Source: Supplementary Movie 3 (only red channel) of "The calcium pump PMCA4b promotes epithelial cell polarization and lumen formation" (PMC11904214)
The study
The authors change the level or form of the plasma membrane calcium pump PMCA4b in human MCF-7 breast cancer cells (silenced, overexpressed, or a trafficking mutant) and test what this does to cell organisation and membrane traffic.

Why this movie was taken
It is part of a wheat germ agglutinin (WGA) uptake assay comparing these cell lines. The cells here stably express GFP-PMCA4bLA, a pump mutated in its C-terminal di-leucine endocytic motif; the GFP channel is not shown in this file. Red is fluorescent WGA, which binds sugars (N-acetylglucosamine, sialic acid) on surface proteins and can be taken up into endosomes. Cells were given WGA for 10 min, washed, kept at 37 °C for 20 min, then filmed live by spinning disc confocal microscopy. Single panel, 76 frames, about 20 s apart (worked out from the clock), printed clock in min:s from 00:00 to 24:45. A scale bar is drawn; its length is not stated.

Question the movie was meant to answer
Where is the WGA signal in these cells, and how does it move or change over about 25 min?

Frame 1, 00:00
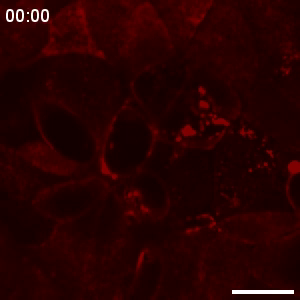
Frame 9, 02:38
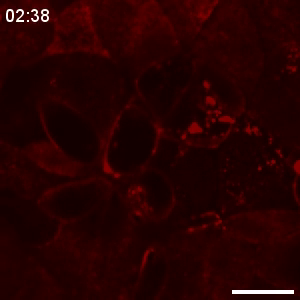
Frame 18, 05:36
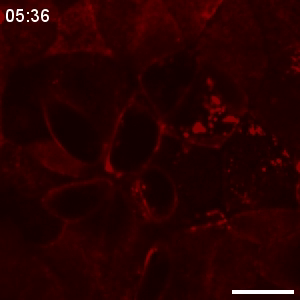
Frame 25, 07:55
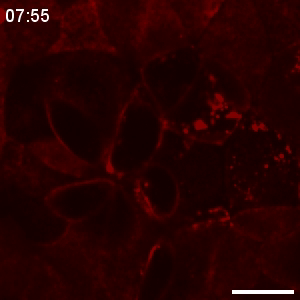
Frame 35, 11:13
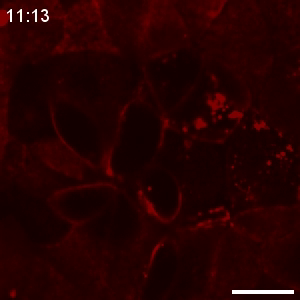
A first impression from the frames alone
A loose WGA cluster becomes a one-sided crescent on the oval wall. Seen: at 00:00 the oval has coarse clumps outside a faint rim. By 05:36 these form a beaded layer, by about 11:13 a solid band, and by 21:07 a smooth thick crescent, while the opposite wall stays thin. The crescent lasts to the end. Inference: surface-derived membrane may be docking on one face of a vacuole or young lumen, giving it polarity. Lectin-driven capping of glycoproteins could also do this. A slice moving from a grazed wall to an edge-on wall is a strong rival, because the dark interior opens at the same time.

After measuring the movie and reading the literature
Lectin clumps become a crescent; cause unresolved
In one cell outline, clumps of a sugar-binding dye turn into a bright one-sided band over 25 minutes, but that cell border also changes its appearance in a second label and the slice through it clears, so the border tilting into edge-on view is somewhat more likely than new polarised membrane.

Depth was never recorded in this film, so the test that would settle the cause cannot be run. A field-wide focus shift, my first suspicion, failed its test: none of seven other red walls and none of seven other green contacts narrows lastingly. What follows concerns one wall of one cell.

The cells carry a mutant calcium pump that is poorly taken up from the surface. Red WGA marks surface sugars and material taken in from the surface. The first reader saw clumps beside a small oval become a bright crescent on the wall facing the rosette centre.

That change is real in the images. After drift correction the signal narrows from about 15 to 7 pixels and its peak doubles. The companion file adds the green pump: a membrane line runs along this wall and joins the network of cell contacts. The oval is therefore probably a cell in section, and the crescent lies at its contact with a neighbour. The early clumps sit on both sides of that line.

Several results favour a sloping border coming edge-on. The green line on the same wall narrows over the same interval, from 14 to 7 pixels, and moves. The hazy lower interior clears. The opposite wall brightens about threefold, so the wall-to-wall ratio ends no higher than it began, and the local red signal falls by 42% before it doubles. Two adjoining profiles of nine others also clear lastingly, which suggests local cell movement or rounding.

Other results do not fit. The green line widens again after frame 40 while the red band stays narrow, and red signal keeps rising at stable width. Real delivery of endosomes to this contact, or lectin clustering, could supply that part. I put local geometry at about 50% and real compaction or delivery at 30%.

Neither of the two other fields repeats the sequence. One oval in silenced cells runs the opposite way, by eye; wild-type clumps become compact bodies at cell corners. One-sided bright walls already exist on two other ovals here at frame 1.

The paper cites the film for random vesicles in the mutant and does not describe the crescent. It counts almost no pre-lumens in this line, against a young lumen. Vesicle tethering at contacts is known from MDCK cysts.

Verdict: a visible change at one contact, cause unproven, most likely geometric. Z-stacks with a nuclear dye would decide.

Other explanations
1. Real compaction or delivery of WGA-bearing endosomes at the contact (about 30%). For: effect is confined to this wall; flux rises frames 35-76 (7516 -> 12150) at stable width; red overlaps GFP late. Against: flux first falls; opposite wall brightens; GFP line changes too; one plane.
2. WGA-driven capping of glycoproteins (about 10%). For: multivalent lectin (established knowledge). Against: early signal on both sides of the contact; wall ratio does not end higher. Untested: needs a monovalent probe.
3. Vacuole or young lumen gaining polarity (about 5%). For: closed dark oval with a rim. Against: GFP line joins the contact network; the paper counts pre-lumens near zero in this line.
4. Field-wide focus drift (about 4%). For: new outlines at lower right and a GFP ring in the large oval late. Against: 0 of 14 other walls narrow.
5. Display, compression or bleaching (about 1%). Red mean falls only 36.8 to 34.5; clipping hides the late peak rather than creating it.

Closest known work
Nearest opened: PMC11904214 (source, passages and figures): same assay; one-sided WGA vesicles for the wild-type pump, random for this mutant. Left as new: only the description of one contact where clumps become a band, cause unresolved.
PMC4822036 (opened, passages): podocalyxin vesicles are tethered at the first cell-cell interface before lumen opening in MDCK cysts. Same idea of vesicles reaching one contact face; differs in cells, 3D culture, defined apical cargo.
PMC9753465 (opened, passages): cadherin adhesion places the apical membrane initiation site, where apical proteins fuse, in mouse embryonic stem cells; no WGA, no crescent.
PMC5710917 (opened, passages): WGA itself causes cytoplasmic vacuoles in cervical cancer cells; relevant to a vacuole reading only.
PMC5598984, PMC7307772 (not opened, abstracts): endothelial vacuoles with apical label fuse into lumens.

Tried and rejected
Field-wide focus drift: tested by width on 7 other red walls and 7 other GFP contacts and rejected as main cause; my first draft had left it open as part of the slice explanation. In that test several tracks hit the search limit or jumped to neighbours (vesicle-cell bottom, disc rim, top-centre cell), and the bottom oval's left wall broadened temporarily (5.8 -> 13.8 -> 5.0 px), so it is a coarse test. Polar segmentation of the oval lost the outline and dark-region flooding leaked; neither area series is used. Shared frame-to-frame flicker of the two walls was absent (rho -0.07). A first loading script failed. Searches on WGA and lumens, capping, vacuoles and cell-in-cell found no matching crescent; titles and abstracts only.

